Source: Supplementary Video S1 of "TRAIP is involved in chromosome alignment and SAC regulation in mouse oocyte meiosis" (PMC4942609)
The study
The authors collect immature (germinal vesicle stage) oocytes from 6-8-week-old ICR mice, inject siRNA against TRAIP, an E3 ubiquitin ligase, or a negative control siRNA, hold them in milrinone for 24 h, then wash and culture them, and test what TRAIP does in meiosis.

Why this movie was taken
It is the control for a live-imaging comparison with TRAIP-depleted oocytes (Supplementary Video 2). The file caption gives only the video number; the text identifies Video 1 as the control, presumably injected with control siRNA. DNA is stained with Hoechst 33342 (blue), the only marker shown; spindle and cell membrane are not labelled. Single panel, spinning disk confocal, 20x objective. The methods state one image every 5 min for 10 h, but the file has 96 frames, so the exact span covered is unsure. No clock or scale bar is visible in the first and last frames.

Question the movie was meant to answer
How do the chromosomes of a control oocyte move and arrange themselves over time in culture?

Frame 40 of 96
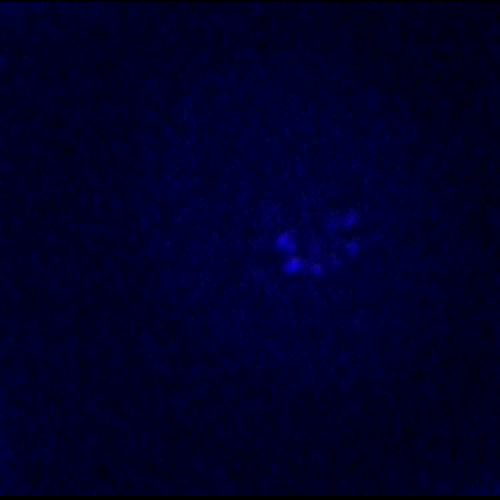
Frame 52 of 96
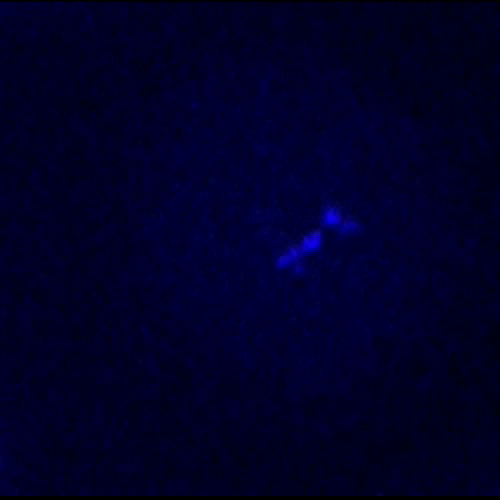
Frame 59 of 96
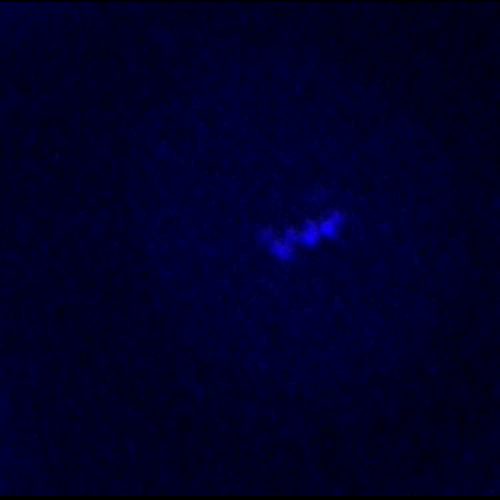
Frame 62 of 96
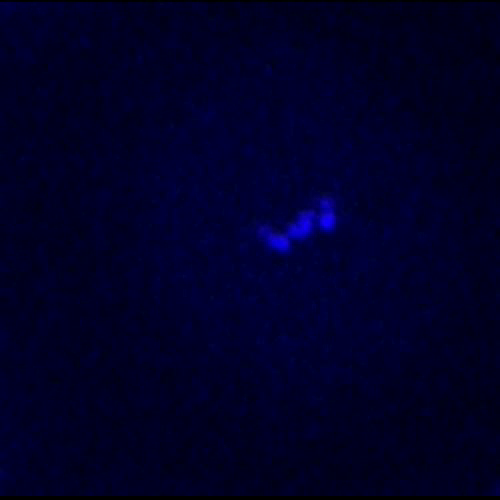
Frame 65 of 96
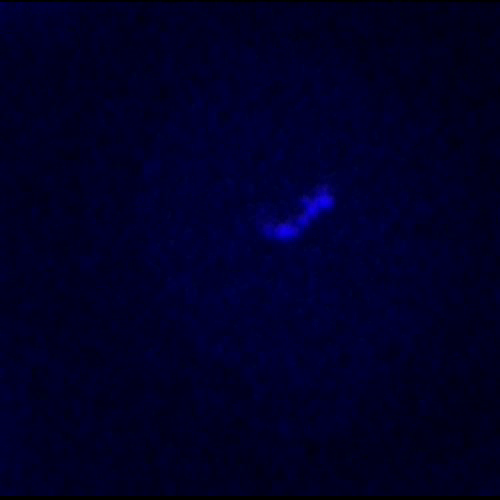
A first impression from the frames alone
The ring flattens into a bar in about 30 min while its long diameter hardly changes. Frames show an open ring of lumps (44-46) with its two brightest groups at opposite ends of one diameter. By 52 lumps on both sides of that diameter have moved onto it or faded, leaving a bar. The end lump farther from the cell centre stays almost in place, and the overall length stays near 22-26 µm (assuming an 80 µm cell). Established: bivalents in other mouse oocytes form a prometaphase belt before the plate. Inference: flattening along one axis only is what a belt would show if it turned from face-on to edge-on, meaning a spindle axis swinging from along the view into the image plane. Congression alone would not require one diameter to be conserved. Visible merging of lumps and brightening suggest that real gathering also contributes. If the turn is real, much of the apparent alignment is spindle reorientation, and scoring congression from a single plane would be misleading.

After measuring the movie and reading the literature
Chromosome ring gathers piecemeal into a bar
In one control mouse egg cell a loose ring of chromosomes becomes a bar over about half an hour to an hour, but the clumps join it at different times and some also shift along it, so it looks mainly like ordinary gathering into the division plate and not a whole ring turning edge-on.

First the limits: this is one event in one control oocyte, in one view, with no spindle label and no documented depth. Congression and tilt cannot be told apart directly; I can only ask whether the motion is that of a rigid ring turning.

The flattening is real. An open ring of lumps near frames 44-46 becomes a bar by about frame 54; RMS width falls from 17 to 10 pixels by 52-54 and 8 by 61-64, with no saturation or repeated frames in the window. The constant diameter is looser than claimed: the tips draw in from about 94 to 82-85 pixels, but RMS length falls 21%, so material also moves along the bar.

A flat ring turning about one diameter must bring all lumps in by the same factor and move none along the axis. Of five lumps I followed, two collapsed towards the line, two closed in by a quarter to a third, and one moved slightly away; axial positions shifted 7-9 pixels rms. A test that allows any depth and any rigid turn also fails: fourth singular value 12.5, against a 99th centile of 10.3 at 2 px noise, where measured noise is about 1.6-1.7. Two of three dim off-bar lumps are still off the bar at frames 54-56 and merge by 60-62; the third fades.

Against my reading: identities were linked by eye. If any linking is allowed, swapping two pairs lowers the tilt misfit from 8-10 to about 6 pixels, still above noise but weaker evidence. At 2.5 px noise the rigid null gives p = 0.014. The extent is nearly kept, and the finished bar later swings in the image plane between about 20 and 67 degrees, so the plate does turn.

The one TRAIP-depleted oocyte flattens over the same frames, but its length grows and no wide ring is clear. So flattening appears in 2 of 2 oocytes and a near-constant diameter at best in 1.

The paper says only that control chromosomes were dynamic and well aligned; Fig. 6 starts at 6:00, after this event, and Fig. 2 is fixed material. The biology is established: the prometaphase belt, with some chromosomes then moving inward (PMC12457643). The same paper scores alignment in 3D, so the viewing-angle caution is already met.

Verdict: flattening seen; near-constant diameter only loosely; whole-ring rotation as main cause not supported (about 8%); ordinary gathering most likely (about 70%); a partial tilt remains open.

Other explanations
1. Whole-ring turn from face-on to edge-on as main cause (about 8%). For: extent nearly kept; the later bar swings in the image plane from about 20 degrees (frame 60) to 67 (83) to 21 (95); an identity swap improves the tilt fit. Against: the free-depth rigid test, axial shifts, and 2 of 3 dim lumps still off the bar at 54-56.
2. Partial tilt plus gathering (about 16%). For: fits everything measured. Against: nothing requires it; untestable without depth.
3. Focus or stage drift as main cause (about 5%; a minor part is likely). For: one dim lump fades, total signal rises. Against: lumps C and E are followed onto the line; cell outline stays within about 5 px.
4. Threshold, saturation or repeated frames (under 1%). Against: visible by eye, none in the window.

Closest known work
PMC12457643 (opened passages): nearest. In mouse oocytes chromosomes congress along the spherical spindle's surface to the rim of the future equator, the prometaphase belt (citing Kitajima 2011), and in late prometaphase some move to the inner equator and stretch earlier (citing Takenouchi 2024). Same: rim arrangement becoming a plate, with inward moves at different times. Differs: 3D with spindle label; alignment scored by principal components of 3D positions, which avoids the viewing-angle problem. Left as new here: nothing firm, only a single-view example.
PMC12214816 (opened passages): kymographs along the 3D spindle axis, again removing viewing angle.
PMC11423871 (opened passages): MII spindles 'often translated/rotated'; those leaving the image plane were discarded.
PMC6063951 (opened passages): single bivalents rotate relative to the spindle in MI; a different movement.
PMC8448345 (abstract only): MII spindle rotation after fertilisation.
Kitajima 2011 and Takenouchi 2024 were not opened.

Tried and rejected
Moments at a 6 sd threshold missed dim lumps; redone lower. That threshold caught cytoplasm in movie 2; redone higher. The dim-lump boxes of a check were contaminated by the bar; replaced by isolated local maxima. Tilt fits with and without in-plane turning failed; freeing lump identities improved them but not to noise. Integrated signal as a depth cue is ambiguous. Searches for out-of-plane tilt in mouse oocyte MI imaging found nothing closer.

